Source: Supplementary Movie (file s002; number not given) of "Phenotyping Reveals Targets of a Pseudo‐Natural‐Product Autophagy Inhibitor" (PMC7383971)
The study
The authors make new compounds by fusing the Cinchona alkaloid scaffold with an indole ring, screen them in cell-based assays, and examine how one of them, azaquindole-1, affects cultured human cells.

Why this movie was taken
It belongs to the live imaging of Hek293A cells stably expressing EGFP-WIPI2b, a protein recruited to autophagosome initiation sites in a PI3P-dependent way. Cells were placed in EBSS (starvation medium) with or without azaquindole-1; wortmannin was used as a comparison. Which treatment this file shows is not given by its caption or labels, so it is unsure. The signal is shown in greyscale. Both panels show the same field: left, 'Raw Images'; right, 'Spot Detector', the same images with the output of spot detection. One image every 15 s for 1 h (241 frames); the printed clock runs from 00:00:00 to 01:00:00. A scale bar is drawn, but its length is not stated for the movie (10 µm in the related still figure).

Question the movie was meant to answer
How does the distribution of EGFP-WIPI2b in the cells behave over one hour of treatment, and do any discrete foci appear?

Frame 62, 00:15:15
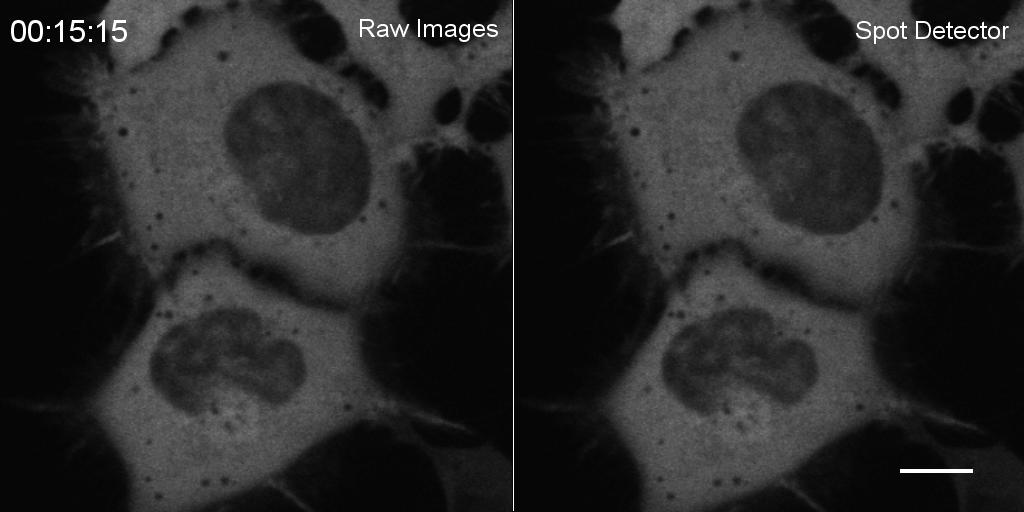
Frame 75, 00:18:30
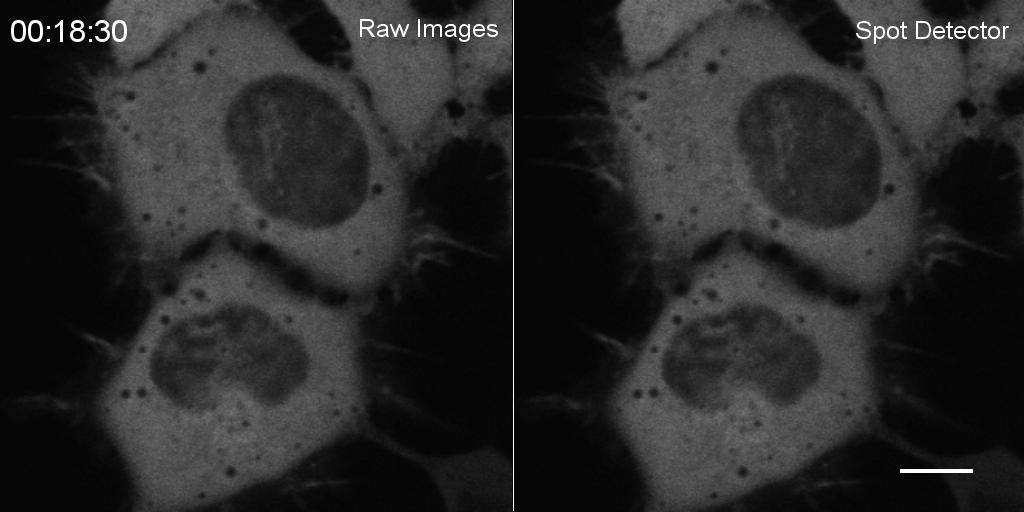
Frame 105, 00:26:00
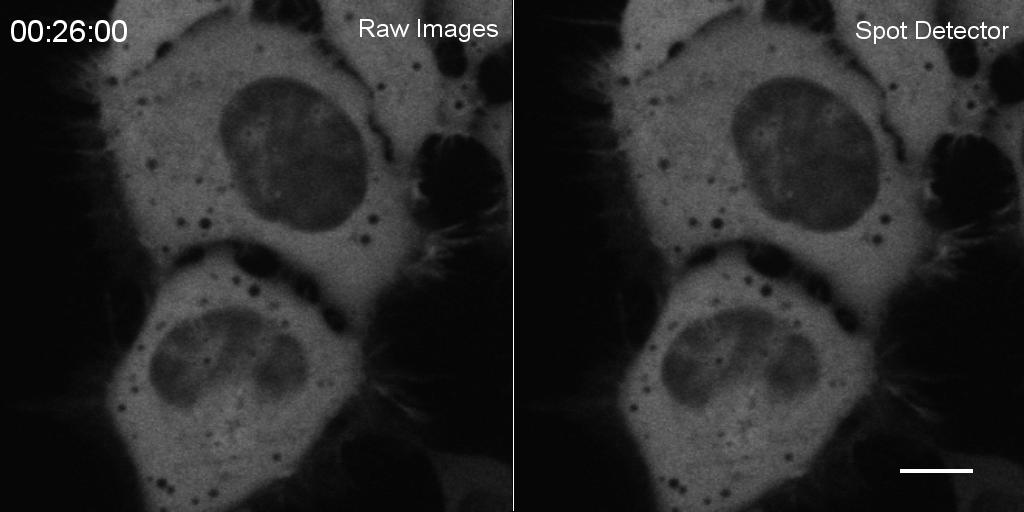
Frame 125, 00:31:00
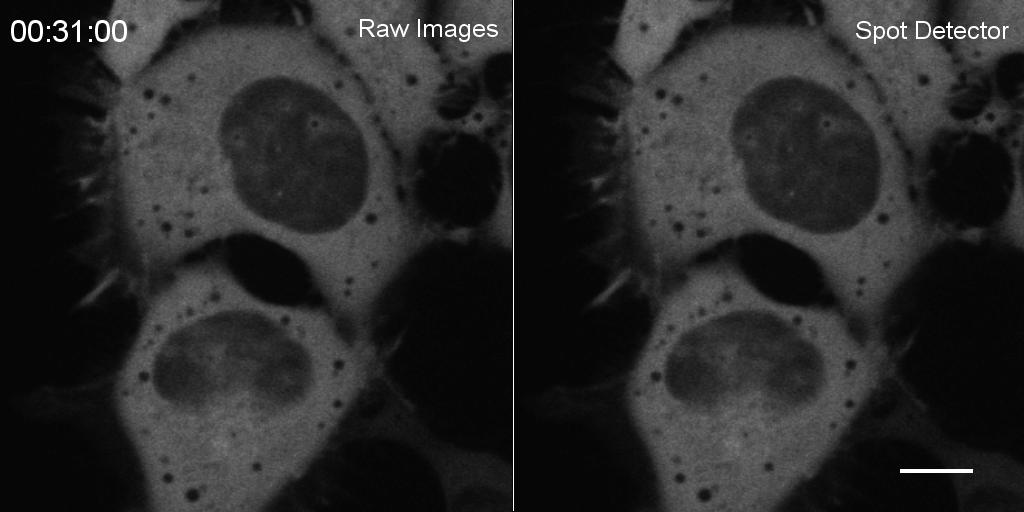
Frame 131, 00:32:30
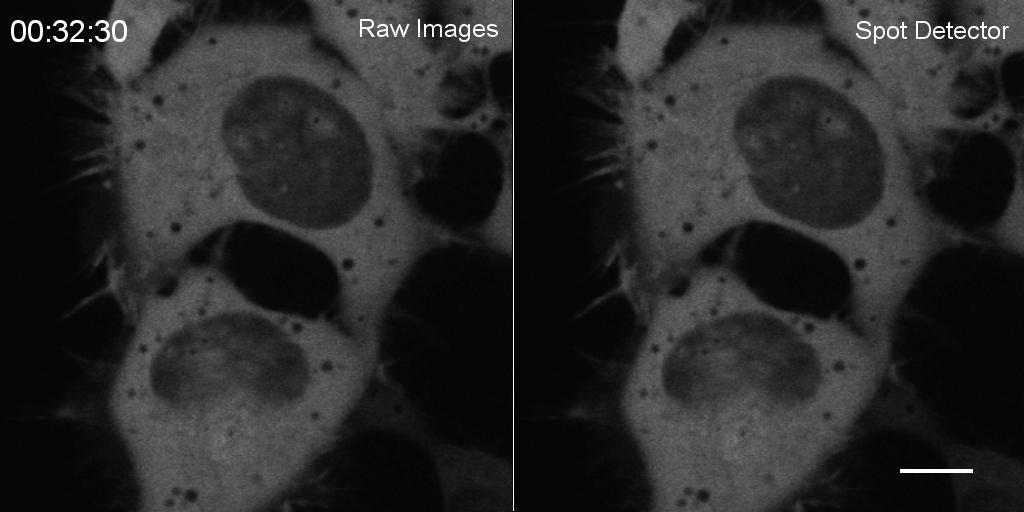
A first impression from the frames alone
WIPI2b-excluding bodies swell and multiply after a lag of about a quarter of an hour. Frames: the bodies are small and change little in size to about 15:15. They are clearly wider by 18:30, wider and more numerous by 26:00, hold their size to about 31:00, then grow further to about 2 µm for the largest at the end (if the bar is 10 µm). Both cells do this despite focus wander in both directions, and the background does not mention it. Established: VPS34 inhibition, loss of PI(3,5)P2 and trapping of basic amines can all swell endosomes or lysosomes. Inference: the treatment probably disturbs endolysosomal membranes as well as WIPI2b recruitment. Fluid-filled macropinosomes and growing lipid droplets also exclude cytosolic protein and remain possible.

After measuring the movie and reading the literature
Autophagy-blocking compound gradually fills two cells with vacuoles
In the two starved human cells measured with the autophagy blocker azaquindole-1, round compartments that exclude the fluorescent protein multiply and take up about eight times more area over an hour, with no such growth in two starved control cells.

What the bodies are, and why they grow, cannot be tested with these files: there is no organelle marker, dextran, lipid dye, z-stack or bafilomycin. There is also only one azaquindole-1 movie. What follows is a finding about two cells.

The treatment can be inferred firmly. The last frame of this movie matches the still labelled 10w-j (azaquindole-1) in Fig. 3k, the other movie matches the vehicle still, and the supplement names one movie of each.

Compartments that exclude EGFP-WIPI2b increase in 2 of 2 central cells. Pooled density rises from 9.8 to 35.2 per 1000 µm² and depth-weighted area from 2.8 to 23.0 µm². In 0 of 2 starved vehicle cells does area trend with time, while bright WIPI2b puncta form. Implanted test holes are recovered at 92-100% in both movies.

A common lag of a quarter of an hour is not supported. In the upper cell, number and area climb from the start, and still do when the first five minutes are removed. The lower cell also climbs before 15 minutes, then pauses between about 10 and 25 minutes and rises again; for its area alone a break near 15-21 minutes fits about as well. Diameter is too noisy to time an onset.

Several results count against a simple swelling picture. Only 26 of 47 followed bodies widened. Image sharpness rose through the hour, and one nuclear-area measure correlated weakly with hole area, so focus may inflate the early rise. One cluster, followed frame by frame, appears to merge into one larger round void; that is one event in a single plane. More bodies, larger ones and some merging is as far as the pixels go.

The likeliest cause, by inference, is PI3P loss. Azaquindole-1 inhibits VPS34 at 350 nM, and the wortmannin still contains vacuoles too. The nearest paper I opened, PMC8946653, reports vacuolized endosomes within an hour of selective VPS34 inhibition. Against this, its Rab11a effect was not reproduced by wortmannin, and PIKfyve-type vacuolation needs VPS34 rather than following its loss (PMC10803372). Trapping of this basic amine remains open.

The source paper pictures the vacuoles at one hour without mentioning or measuring them. What is left as new is small: this compound, these starved cells, and a time course in two of them. The deciding experiment compares azaquindole-1 with SAR405 and an inactive 9w analogue, using Rab5, Rab11, LAMP1, dextran and bafilomycin A1.

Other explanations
None is excluded by a marker.
1. Basic-amine trapping in acidic organelles, about 18%. For: quinuclidine amine (established knowledge), early onset. Against: the wortmannin still also shows vacuoles. Needs bafilomycin A1 or an inactive 9w analogue.
2. Other lipid kinases or PI(3,5)P2 loss, about 8%. PIK3C2G is also inhibited at 497 nM. Against a PIKfyve-type swelling: vacuolation by a PIKfyve-inhibiting compound needs VPS34 and is blocked by 3-MA (PMC10803372). My text search found no PIKFYVE/PIP5K3 entry in the kinase panel, so direct inhibition is untested.
3. Macropinosomes, about 7%. For: active edges, apparent merging. Needs dextran.
4. Lipid droplets, about 3%. Against: deformation and apparent merging within about a minute in one cluster; no growth in vehicle cells.
5. Focus or cell-height change as the whole cause, about 2%; as a contributor, especially in the first 5 min, likely. For: sharpness rises, rho 0.94. Against: growth remains when the first 5 min are dropped, and is about 8-fold.
6. Field-to-field difference or starvation alone, about 2%. Against: s003; but it is one field and the two fields differ in cell shape.

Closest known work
Nearest: PMC8946653 (opened). Same: VPS34 inhibition enlarges and vacuolizes endosomes on a scale of tens of minutes to an hour. Differs: VPS34-IN1 and SAR405 in Balb 3T3 and HeLa, with Rab markers at fixed times. Left as new: azaquindole-1, starved Hek293A, and a 15-s size-and-number curve in two cells.
PMC3789715 (opened): Vps34 knockout MEFs, enlarged EEA1 endosomes, vacuolization after prolonged loss; days.
PMC10803372 (opened): PIKfyve-type vacuolation blocked by 3-MA; opposite dependence.
PMC4209782 (opened) and PMC7446895 (opened): other VPS34 inhibitors; no vacuole time course in the passages found.
PMC4614855 (abstract only): quinacrine trapping enlarges vacuoles.
Ten searches found no vacuole report for azaquindoles; the search covers only open titles and abstracts.

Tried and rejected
Detector 1: nuclear mask leaked and dropped a vehicle cell. Detector 2: missed 2-µm holes (1-7 of 25 implanted), so its sizes were discarded. Tracking: 26 of 47 bodies widen, near chance, so steady swelling of each body is not claimed. A uniform 15-min lag was rejected; my first statement that neither cell has any pause was narrowed after a check. Repeated-frame artefact rejected.

